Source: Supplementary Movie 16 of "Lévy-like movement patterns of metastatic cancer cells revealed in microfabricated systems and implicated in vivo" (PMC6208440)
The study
The authors film cancer cells of differing metastatic potential on adhesive lines that confine them to movement in one dimension, measure how long they travel before reversing, and test what inhibiting actin regulators does to their movement.

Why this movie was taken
It belongs to a set (Movies 16-18) used to look at front and rear protrusion and retraction in human MDA-MB-231 breast cancer cells with and without inhibitors. The text assigns Movie 17 to the Arp2/3 inhibitor CK666 and Movie 18 to blebbistatin plus NSC23766, so this one is probably the untreated control; its own caption is not available and the treatment is not certain. It is a single narrow greyscale strip, apparently transmitted light, with no fluorescent marker visible. The study's tracks are 20 µm wide and laminin-coated. The clock runs from 0:00:00 to 36:40:00 (h:min:s) over 441 frames, about 5 min apart. Scale bar 50 µm.

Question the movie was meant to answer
How does the cell move along the track over many hours, and how do protrusion and retraction at its two ends relate to each other and to its movement?

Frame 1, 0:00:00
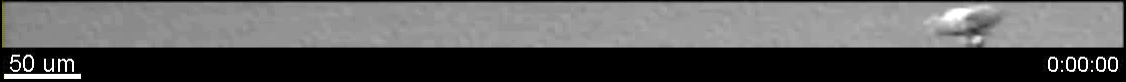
A single MDA-MB-231 cell, a mesenchymal-like and highly metastatic breast cancer line, sits on a laminin track that leaves it only two ways to go. In cells like this, Rac and Arp2/3-driven branched actin pushes out a lamellipodium, integrins grip the laminin behind it, and RhoA/ROCK-driven myosin II contracts the body and pulls the rear off its adhesions. On a line, each end can serve as front or rear, so persistence depends on one end keeping the protrusive role while the other keeps retracting; a reversal means the two ends swap. The movie probes that coupling, probably without inhibitors, although the treatment is not confirmed.

At time zero the cell is compact, about 50 µm long, with a thick, strongly refracting body that suggests it is only partly spread. It tapers toward both ends, and neither carries a clear broad, flat lamellipodium, so its polarity can't be assigned from one still. A small rounded body touches its side; it could be a bleb, a cell fragment or debris. The cell lies near one end of the imaged stretch, with roughly 600 µm of apparently empty track on one side and under 100 µm on the other, so a long run in view is possible in only one direction.

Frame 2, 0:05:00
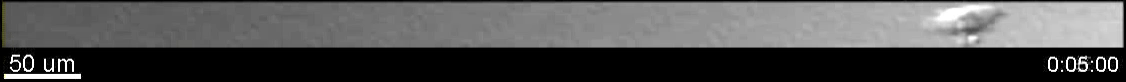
The cell holds its place over these five minutes: neither tapered end advances or withdraws measurably along the laminin, so no front or rear has emerged yet. A cell crawling at about 1 µm/min, a plausible pace for this line on such tracks, would have moved roughly 5 µm, enough to notice here, so the cell is either paused or moving more slowly than that. Any protrusion is probably small and undone by retraction, or the two ends are pulling against each other through adhesions that both still hold; a single interval can't separate these.

The body looks slightly flatter and more textured, but the illumination of the whole strip also shifted, so this is not good evidence of spreading. The small rounded body remains beside the cell; persisting for five minutes makes a single short-lived bleb less likely, since blebs usually retract within a minute or two, and favours a fragment or debris.

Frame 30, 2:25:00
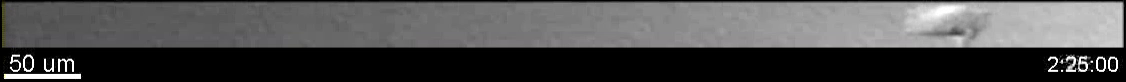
The cell has begun a slow, hesitant shift toward the long empty stretch of track. The end facing that stretch advances roughly 10 µm by about 0:50 while the opposite, pointed end withdraws by a similar amount, so length stays near 50-55 µm and the ends look coupled. After that there is little net gain: the leading end reaches a little further near 1:40, then gives back a few micrometres by 2:00. Net movement is about 12 µm in 140 minutes, or 0.1 µm/min, so this is a weakly polarised cell rather than one on a persistent run.

The body also loses its bright, thick relief and takes on a broader, blunter leading side with a straight lower border, consistent with spreading to the track edge. Branched actin probably widens that side, but new adhesions may not yet hold it. The small rounded body stays put at first as the cell slides past, then lies against its trailing side from 2:00, which favours a fragment or debris stuck to the cell.

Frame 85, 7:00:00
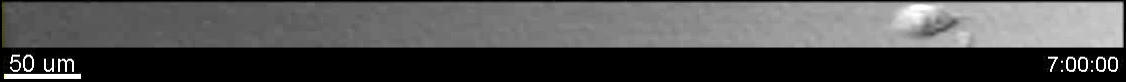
The cell fails once at its front, briefly backs up, then makes its first real step toward the long empty track. From 2:25 to 4:40 it stretches only slightly, to just under 60 µm, with both ends nearly stationary, probably because adhesions at each end hold against the other. By 5:30 the front has withdrawn about 20 µm while the opposite end pushes out about 10 µm as a pointed tip, leaving a thick, refractile body about 43 µm long. Front adhesions probably gave way under myosin contraction and the whole cell shifted backward, so this is a front collapse with a short-lived attempt at the opposite polarity.

The original front then re-extends about 20 µm by 6:15 as the pointed end gives back nearly 10 µm, and by 7:00 it gains roughly 10 µm more as the rear pulls in about 20 µm. Protrusion thus precedes most of the rear retraction, perhaps because tension built until the rear adhesions released.

The bright rounded body lies on or beside the cell until about 4:05 and is gone by 4:25, consistent with a loosely attached fragment or debris. A separate, fainter body at the track edge stays in place as the rear leaves it, so that one is fixed to the substrate.

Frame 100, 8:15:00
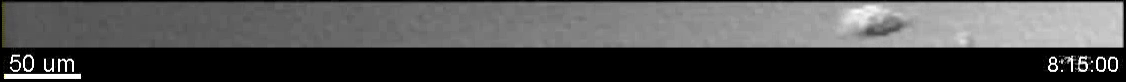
The cell turns its first step into a steady run toward the long empty track, with front and rear now moving almost in concert. Over 75 minutes each end travels about 35 µm, roughly 0.5 µm/min, while cell length stays near 42-47 µm. The immobile body beside the track, next to the rear at 7:00, is now well behind it.

The run begins as the thin tail seen at 7:00 disappears by 7:10, probably because its last adhesions released and myosin II pulled it in. After that the rear withdraws in small, regular steps, unlike the earlier hold and sudden release. The front also speeds up, from about 0.3 µm/min before 7:40 to 0.6 afterward.

One explanation is that weaker rear grip lowers the tension opposing the front, so branched actin there yields more net advance; stronger protrusion alone could do the same. The body stays thick and compact, with a blunt front but no clearly resolved lamellipodium, so this run does not require a highly stretched cell.

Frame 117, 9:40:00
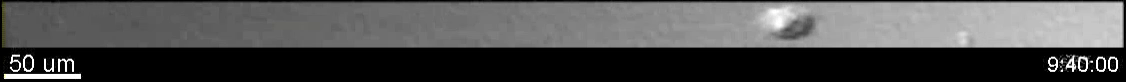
The cell keeps its polarity and runs on toward the long empty track without reversing, with its rear coming in by repeated small jumps. In 85 minutes the front gains about 50 µm and the rear about 60 µm, or 0.6-0.7 µm/min, slightly faster than before, so the cell shortens from about 46 to 36 µm. The rear snaps in about 10 µm within five minutes at 8:20, 8:35, 9:20 and 9:30, and between these jumps it moves little or creeps back a few micrometres.

Its shape follows the jumps: tapered while it lags, as at 8:25 and 9:00, and blunt and rounded after a release, as at 8:20 and 9:10. A taper usually marks membrane still held by old adhesions, so the trailing adhesions probably load and then yield every 10-30 minutes, with myosin II pulling the freed rear in. The front continues to advance through these jumps, so shortening here doesn't signal the front collapse seen near 5:30. Faint, low-contrast material ahead of the thick body around 9:00-9:10 may be a thin lamella, but a lamellipodium still can't be resolved.

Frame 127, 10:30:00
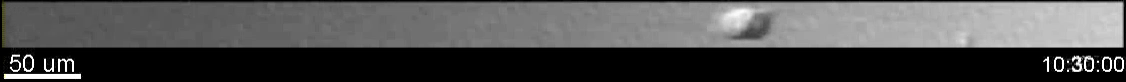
The cell keeps running toward the long empty track, but its rear, still working in bursts, briefly pushes the wrong way. Both ends net nearly 30 µm in 50 minutes, or about 0.55 µm/min, and length ends near 38 µm. Between 9:55 and 10:05 the rear snaps in about 15 µm while the front gains 6 µm, rounding the cell to about 30 µm. The rear then re-extends roughly 7 µm as a flatter, tapering end, taking length to about 44 µm by 10:20, before pulling in about 12 µm by 10:30.

The front creeps forward throughout, at about 0.5 µm/min while the rear is pushing out and about 0.8 µm/min once the rear has come back in, so this is a failed rear protrusion, not a reversal. Relaxation after strong myosin contraction could let the rear respread, or Rac and branched actin could briefly restart there; unlabelled images can't separate these.

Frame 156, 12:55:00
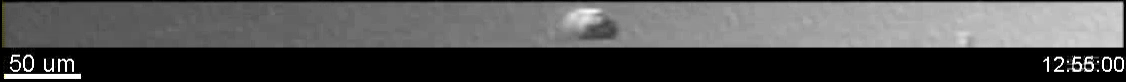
The cell keeps its polarity and runs on toward the long empty track, with its rear alternately lagging and catching up. Both ends net about 100 µm in 145 minutes, or 0.7 µm/min, but out of phase. By 11:00 the front has gained about 10 µm while the tapered rear has hardly moved, and the cell lengthens from about 39 to 50 µm. The rear slips in about 10 µm by 11:05, lags again until the cell is back near 50 µm at 11:40, then draws in nearly 30 µm by 12:05, against about 20 µm at the front, and becomes blunt. It catches up again by 12:55, leaving the cell near 37 µm.

Stretch probably loads the rear adhesions until they yield to myosin II contraction. The front nearly pauses at about 0.3 µm/min from 10:40 to 11:00 while the rear holds, advances at about 0.6 µm/min after the 11:05 slip, and reaches about 0.8 µm/min after 11:40. That timing fits the 8:15 suggestion that tail tension restrains the front, although stronger branched-actin protrusion or firmer front adhesion could contribute. A pale, thin margin ahead of the thick body around 11:20-11:40 is probably a lamella.

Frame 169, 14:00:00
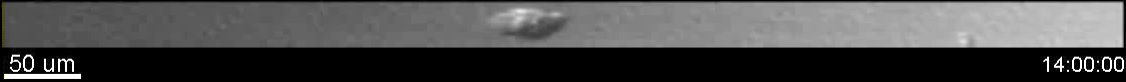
The cell holds its direction along the empty track, with a nearly steady front and a rear that sticks and slips. The front gains about 47 µm in 65 minutes (0.7 µm/min), but the rear only about 33 µm, so the cell lengthens from about 37 to 50 µm. The rear keeps pace until 13:15, then stalls and tapers while the front adds roughly 10 µm. By 13:40 it has pulled in about 13 µm and become blunt, before slowing again and tapering by 14:00.

The front hardly changes speed during the stall or the release, so tail tension can restrain it only some of the time, unlike the near-pause before 11:05. Branched actin and new front adhesions probably sustain advance through these swings in tension, while myosin II pulls the rear free intermittently. The rear released near 48-50 µm both here and around 11:00 and 11:40, which hints at a stretch threshold, but the cell held at nearly 60 µm before its run, so length alone can't set it.

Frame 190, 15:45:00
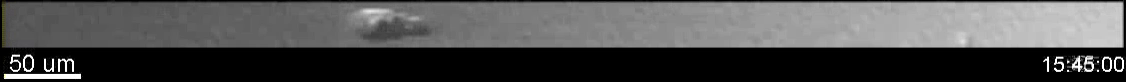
The cell keeps running toward the far end of the empty track and is now faster: both ends net about 90 µm in 105 minutes, or 0.85 µm/min. Its rear first catches up, covering about 57 µm by 14:50 against 42-46 µm at the front, so the cell shortens from about 50 to 36-38 µm and the taper becomes a blunt, squared end. This retraction comes in several steps of about 10 µm spread over 50 minutes rather than one snap, so trailing adhesions probably yield in succession under myosin II.

The rear then lags, and the cell lengthens to about 45 µm by 15:10. Both ends move on quickly until 15:25-15:30. Between 15:35 and 15:45 the rear tip pushes back about 6 µm as a thin process while the body moves on, leaving a tail. The front also slows, to roughly 0.3-0.6 µm/min, although its faint margin makes that uncertain. The tail may be partly a small failed protrusion at the rear rather than only membrane held behind, and its tension may oppose the front, or protrusion may be pausing on its own; polarity is unchanged.

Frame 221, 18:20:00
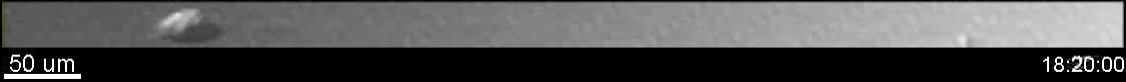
The cell keeps its polarity and crosses roughly another 125-135 µm in 155 minutes (0.8-0.9 µm/min), its rear again dragging and then catching up. The tail left at 15:45 has pulled in by 16:10. A new thin tail trails by 16:35, when the rear has gained only about 7 µm against 22 µm at the front, stretching the cell to roughly 60 µm. The rear then covers about 65 µm by 17:30, leaving a compact cell near 40 µm.

The front advances at about 0.9 µm/min while that tail forms, so rear tension probably didn't cause the slowing at 15:45. The greater stretch also weakens the 48-50 µm release threshold; adhesion strength and myosin II activity probably vary from cycle to cycle.

At 17:55 a faint, thin margin reaches about 15 µm ahead of the thick body, probably a lamella. By 18:20 the body has moved up into that space while the outermost edge has gained little, consistent with protrusion first and body translocation after.

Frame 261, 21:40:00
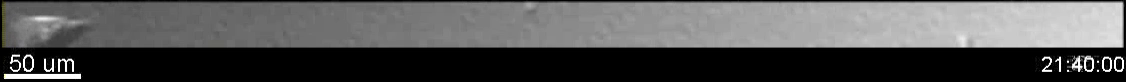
The cell ends its long run here: the front stalls, and the former rear begins to extend back along the stretch already crossed. Until 20:00 polarity holds, with both ends covering about 80 µm in 100 minutes (0.8 µm/min). The front reaches the limit of the imaged stretch by about 20:20 and gains nothing visible afterward, although a thin lamella there could be missed or cut off.

The rear is unsettled before it changes role. It re-extends about 8 µm by 20:40, then pulls in about 12 µm by 20:55, leaving a compact cell, broad at the stalled end. From 21:00 it pushes out again and by 21:40 has gained 15 µm or more as a thin point, while the thick body shifts slightly the same way.

This could be the start of a reversal, with Rac-driven protrusion moving to the old rear as the front weakens. However, earlier rear re-extensions (by 10:20 and 20:40) failed, and this tip is a point, not a broad lamellipodium. The trigger is unclear: the laminin may end here, or polarity may be fading spontaneously.

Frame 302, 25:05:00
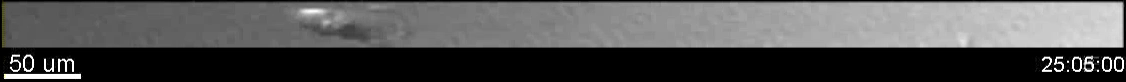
The cell completes the reversal: the end that trailed for about 13 hours is now the front and runs back along the track already crossed. The swap is contested. The thin point seen at 21:40 fails, pulling in about 15 µm by 21:50. At 22:05 the same end instead puts out a broad, thin curved margin, probably a lamella, and only then does the old front withdraw, by about 20 µm at 22:15. The old front pushes back about 15 µm by 22:40 as a thin point, stretching the cell to nearly 70 µm by 22:50, then snaps in about 25 µm within five minutes and has given up about 50 µm by 23:20. Rac-driven protrusion probably competed at both ends until myosin II contraction and adhesion release won at the new rear.

Both ends then cover about 170 µm between 22:50 and 25:05, or 1.3 µm/min, faster than the outward run, with the rear again coming in by snaps of about 25 µm (23:35, 23:55). A lamella-like margin recurs ahead of the body, and by 25:05 its broad curved edge lies roughly 25 µm ahead. Stronger branched-actin protrusion could explain the extra speed. A broad lamella, not the earlier point, marks the polarity that lasted; what triggered the turn is still unclear.

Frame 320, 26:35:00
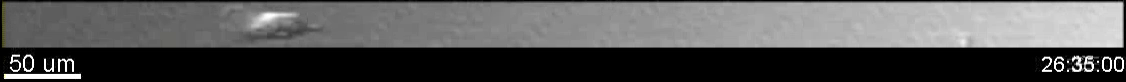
The cell reverses again, mid-track and much faster than before. Until 25:35 it keeps running back along the crossed stretch at about 1 µm/min. The lamella-like margin, about 20 µm ahead of the body at 25:30, fades by 25:40, and in the 25:40 frame a new thin margin, probably a lamella, has appeared about 15 µm beyond the old rear. The thick front still holds its place until 25:45 and only then draws back about 13 µm by 25:50, while the old rear's thick edge has moved about 10 µm outward. Both ends then travel about 55 µm the other way by 26:35, with a broad margin ahead and a thin tail at the new rear.

So lamellar protrusion switched ends before the thick front retracted: Rac and branched actin probably restarted at the old rear as they faded at the front, and myosin II then pulled in the losing end. The first swap took hours of competition, this one about 15 minutes, although the cell did stretch from about 47 to 60 µm in its thick body during it. Empty-looking track lay ahead, so reaching a track end isn't required, favouring spontaneous polarity loss, although an unseen laminin defect remains possible. The faster run also proved shorter-lived, so speed alone doesn't set persistence in this cell.

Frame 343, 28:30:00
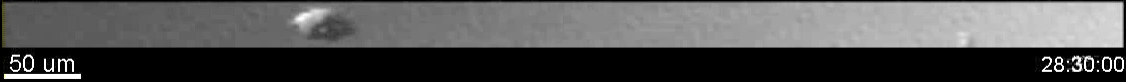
The cell reverses a third time, again mid-track, then stretches both ways and compacts. By 26:55 a thin margin, probably a lamella, lies 20 µm or more ahead of the thick body, and the cell spans roughly 80 µm. That stretch ends in rear release: by 27:00 the rear has snapped in about 30 µm, leaving a rounded cell near 40 µm. The same rear then pushes back out about 12 µm by 27:15 while the front only creeps. By 27:20 the front has begun to withdraw, and by 27:30 it has given up about 25 µm while the old rear has gained 20 µm more, with a faint margin, probably new lamella, beyond it.

Old-rear protrusion thus came before front withdrawal, as at the 25:40 swap. Because the stretch had already been relieved, overload of the front adhesions is an unlikely trigger; Rac restarting at the old rear while the front slowed fits better. The new front slows after 27:50 and stalls by 28:30. The rear holds and even creeps back about 10 µm, stretching the cell to nearly 80 µm, then snaps in about 30 µm by 28:30, leaving a thick cell near 40 µm.

The cell had already crossed both mid-track turning sites, so the permanent laminin defect I left open at 26:35 is unlikely; fading polarity fits better.

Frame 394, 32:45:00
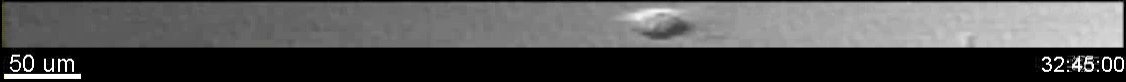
The cell keeps the polarity it set at the third reversal, but not without backward lapses, as it returns toward its starting end. Both ends net about 215-220 µm in 255 minutes (0.85 µm/min). It restarts poorly: the rear snaps in about 33 µm by 29:00, then re-extends nearly 20 µm by 29:20 as the cell stretches to about 70 µm, and the front withdraws almost 20 µm by 29:25. The whole cell has slipped back, yet by 29:55 the old rear has pulled in again, so this is a failed reversal. Speed then averages roughly 1 µm/min, with a second, smaller backstep at both ends between 31:40 and 31:55.

Front and rear work out of phase, like an inchworm: the cell is about 60 µm long at 30:40 but near 44 µm in its thick body at 29:55 and 31:20, where the rear is blunt. Much of the catching up comes in single snaps, about 35 µm between 31:15 and 31:20 and 33 µm between 32:00 and 32:05, probably as loaded adhesions fail and myosin II pulls the rear in.

By 32:00 a thin, curved margin, probably a lamella, lies about 20 µm ahead of the body while a thin tail trails, spanning nearly 80 µm. By 32:45 the body has moved past that margin and the tail is largely drawn in. Rear protrusion with front withdrawal can therefore still be reversed; which end's adhesions hold probably matters more.

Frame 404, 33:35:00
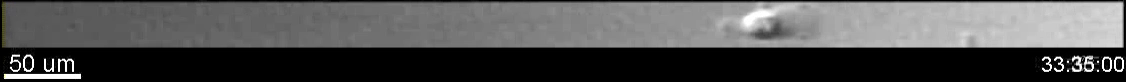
The cell keeps its polarity and speeds up toward its starting end, in a clear protrude, release and catch-up cycle. By 32:55 a thin margin, probably a lamella, reaches about 20 µm ahead of the body while the tapered rear holds until 33:00, stretching the cell to nearly 80 µm. The rear then pulls in about 43 µm by 33:20, in two slips of 20-24 µm, and another 25 µm or so between 33:25 and 33:30, and the flat body rounds into a thick mass, probably as myosin II contracts it and the rear adhesions give way.

The lamella stays out through this contraction, and by 33:35 its broad edge lies about 25 µm ahead, having advanced about 1.4 µm/min since 32:55. Its fastest gain comes with the later rear releases, between 33:20 and 33:30, which again fits tail tension restraining the front, though the edge is too faint to be sure. Near-80 µm stretch ends in rear release, not reversal, consistent with firm front adhesion.

At 33:30 the rear is bare and rounded, but by 33:35 faint material extends about 12 µm behind it, so the rear has probably put out a small new protrusion as the contraction relaxed.

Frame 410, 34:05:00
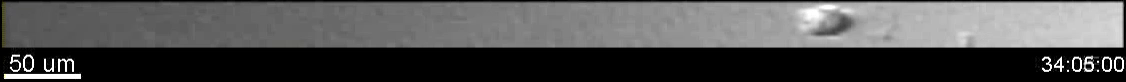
The cell repeats its stretch-and-release cycle, ending in a rear snap as fast as the quickest so far. The small rear protrusion seen at 33:35 doesn't compete as a front: it tapers into a thin tail that stays nearly fixed until 33:55, while the thick mass flattens and spreads along the track and the faint lamella edge advances about 1.5 µm/min. The cell reaches roughly 90 µm. The rear slips about 8 µm by 34:00, then pulls in about 35 µm by 34:05, at least 7 µm/min, much like the snap between 31:15 and 31:20, leaving a rounded body about 40 µm long.

Such a snap suggests that the last rear adhesions failed together, so stored elastic tension probably recoiled the tail alongside myosin II contraction. The thick front edge hardly moves, and the lamella remains about 25 µm ahead, so its adhesions probably held and polarity survives the largest stretch yet.

The lamella edge again gains most during the release interval, perhaps 15 µm, which adds some support to tail tension restraining the front, though that edge is faint.

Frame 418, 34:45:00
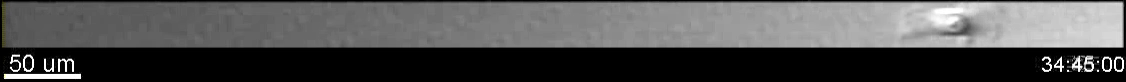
The cell repeats the stretch-and-snap cycle, then contracts so hard that it rounds and blebs. Until 34:20 its rear holds while the faint lamella edge advances about 25 µm, reaching a total length near 90 µm, much as before the last release. The rear then pulls in about 37 µm by 34:25 and another 27 µm by 34:30, leaving a body only about 25 µm long. By 34:40 it is covered in round lobes, probably blebs from myosin II pressure detaching membrane from cortex. That argues against myosin II inhibition here, though not against other treatments.

The cell respreads quickly, so dying is unlikely. Through all this the front edge gains about 70 µm, passing the immobile body, so adhesions there evidently held. By 34:45 thin margins flank the body on both sides, and the one at the rear reaches roughly 12 µm behind its 34:40 limit. Polarity is therefore probably weakening, but such rear protrusion has failed before, so this isn't yet a reversal.

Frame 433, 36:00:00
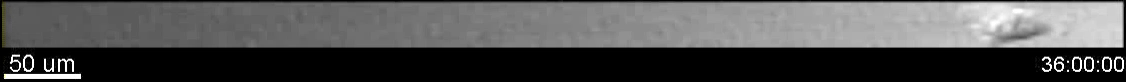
The cell nearly loses its polarity by protruding at both ends, but again pulls the rear in and keeps facing its starting end. The rear margin seen at 34:45 doesn't become a front: it tapers and holds until 35:05, then comes in by about 30 µm in five minutes, and the body rounds at 35:10. From then to 35:50 the cell respreads, its ends moving apart by about 25 µm each. It reaches roughly 75-80 µm, tapered at both ends, so Rac-driven protrusion was probably active on both sides.

By 36:00 the thick rear has come in about 35 µm, again within five minutes, while the front edge holds or gains slightly, so the rear adhesions probably gave way first under myosin II contraction. Since 34:45 the body has netted only about 40 µm (0.5-0.6 µm/min), so competition between the ends costs speed even without a reversal.

The small body at the track edge, immobile since before 7:00, now moves: as the cell passes over it, it is carried about 15 µm in the cell's direction by 35:10, then stays put. It probably stuck to the cell's flank and was swept forward as the body contracted, so the cell can pull debris loose from the track.

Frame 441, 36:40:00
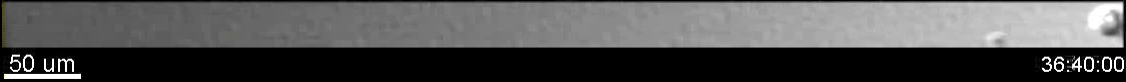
The cell finishes with one more stretch-and-release, keeping its polarity as it leaves the imaged stretch past its starting end. A thin margin, probably a lamella, lies roughly 20 µm ahead of the thick body by 36:05. The body then flattens and its front advances about 20 µm while the rear barely moves, reaching nearly 70 µm by 36:25. By 36:35 the rear has pulled in about 40 µm, then another 20 µm or so by 36:40, at least 4 µm/min. Rear adhesions probably failed under myosin II tension and elastic recoil, rounding the cell into a thick mass drawn toward front adhesions that still held. The front is cut off at the end, so a following reversal can't be excluded.

The debris the cell had dragged stays on the track as the rear leaves, nearly 20 µm from where it rested for most of the movie, so it detached from the cell again.

Across the movie, front advance and rear retraction are coupled but often out of phase. Each reversal came when the old rear protruded while the front had stopped or slowed, and rear protrusion that failed to hold left polarity unchanged.

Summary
The cell crawls by extending one end, gripping laminin and pulling the other end in; branched actin and myosin II probably drive these steps, though neither is labelled. It hesitated at first, and its front collapsed by about 5:30. From 6:15 it held one polarity for about 14 hours, crossing most of the empty track while its speed rose from about 0.5 to 0.9 µm/min. Its front stalled at the end of the imaged stretch near 20:20. A thin point at the old rear failed, a broad lamella replaced it at 22:05, and by 23:20 the old rear had won. The cell ran back at about 1.3 µm/min, reversed mid-track in about 15 minutes (25:35-25:50), and reversed again at 27:15-27:30. It then headed for its starting end, with a failed turn at 29:20-29:30, stretching to about 90 µm before abrupt rear releases (34:05, 34:25-34:30). It briefly blebbed (34:40) and extended at both ends (35:50), yet kept its direction and was leaving the imaged stretch by 36:40.

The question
Partly answered. The cell moves in long directed runs broken by pauses and three completed reversals. Over hours its ends travel equal distances; over minutes they are out of phase: the front advances fairly steadily, while the rear sticks and then slips, by about 10-20 µm in five minutes on the outward run and up to 35-38 µm later. The front tends to step further during or just after a rear release, but also advances through rear stalls (13:15), so tail tension may restrain it without controlling it. In each reversal the old rear protruded before the thick front withdrew (22:05, 25:40, 27:00-27:15). Rear protrusion alone isn't enough (10:20, 21:40, 29:20, 34:45). One unlabelled cell, five-minute sampling and faint lamellae leave causation open. This cell ranged over 600 µm, whereas the cells in the companion movies assigned to inhibitors stayed within about 200 µm, which fits an untreated control without proving it.

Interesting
First, reversals began with protrusion at the old rear, not with collapse of a stretched front: near 80 µm the rear simply released (27:00, 28:30, 33:20), and the third reversal came after that release, from a cell under 60 µm long. A new lamella may compete for Rac and branched actin until the old front is pulled in. I am moderately confident in the order, less in the cause. A Rac reporter imaged every 30 seconds, with local photoactivation of Rac at the rear, would test it.

Second, after the rear snapped in, the cell rounded and blebbed (34:40), then respread without losing direction. Sudden recoil may raise cortical pressure while front adhesions preserve polarity. The blebs are probable, the mechanism a guess. Faster imaging with membrane and myosin II markers, plus graded ROCK inhibition, would help.

Third, the cell was faster on track it had already crossed (about 1.1-1.3 µm/min, against 0.5-0.9 outward), with longer stretches and larger rear snaps. In another study, cells moved faster on micropatterns that earlier cells had conditioned with their footprints [PMC8257581]. Here, however, speed had already risen on fresh track, and the cell stayed fast as it passed its starting end, so elapsed time or a change in cell state may explain it better. Confidence is low. Compare fresh and pre-crossed tracks at matched times, staining for deposits.

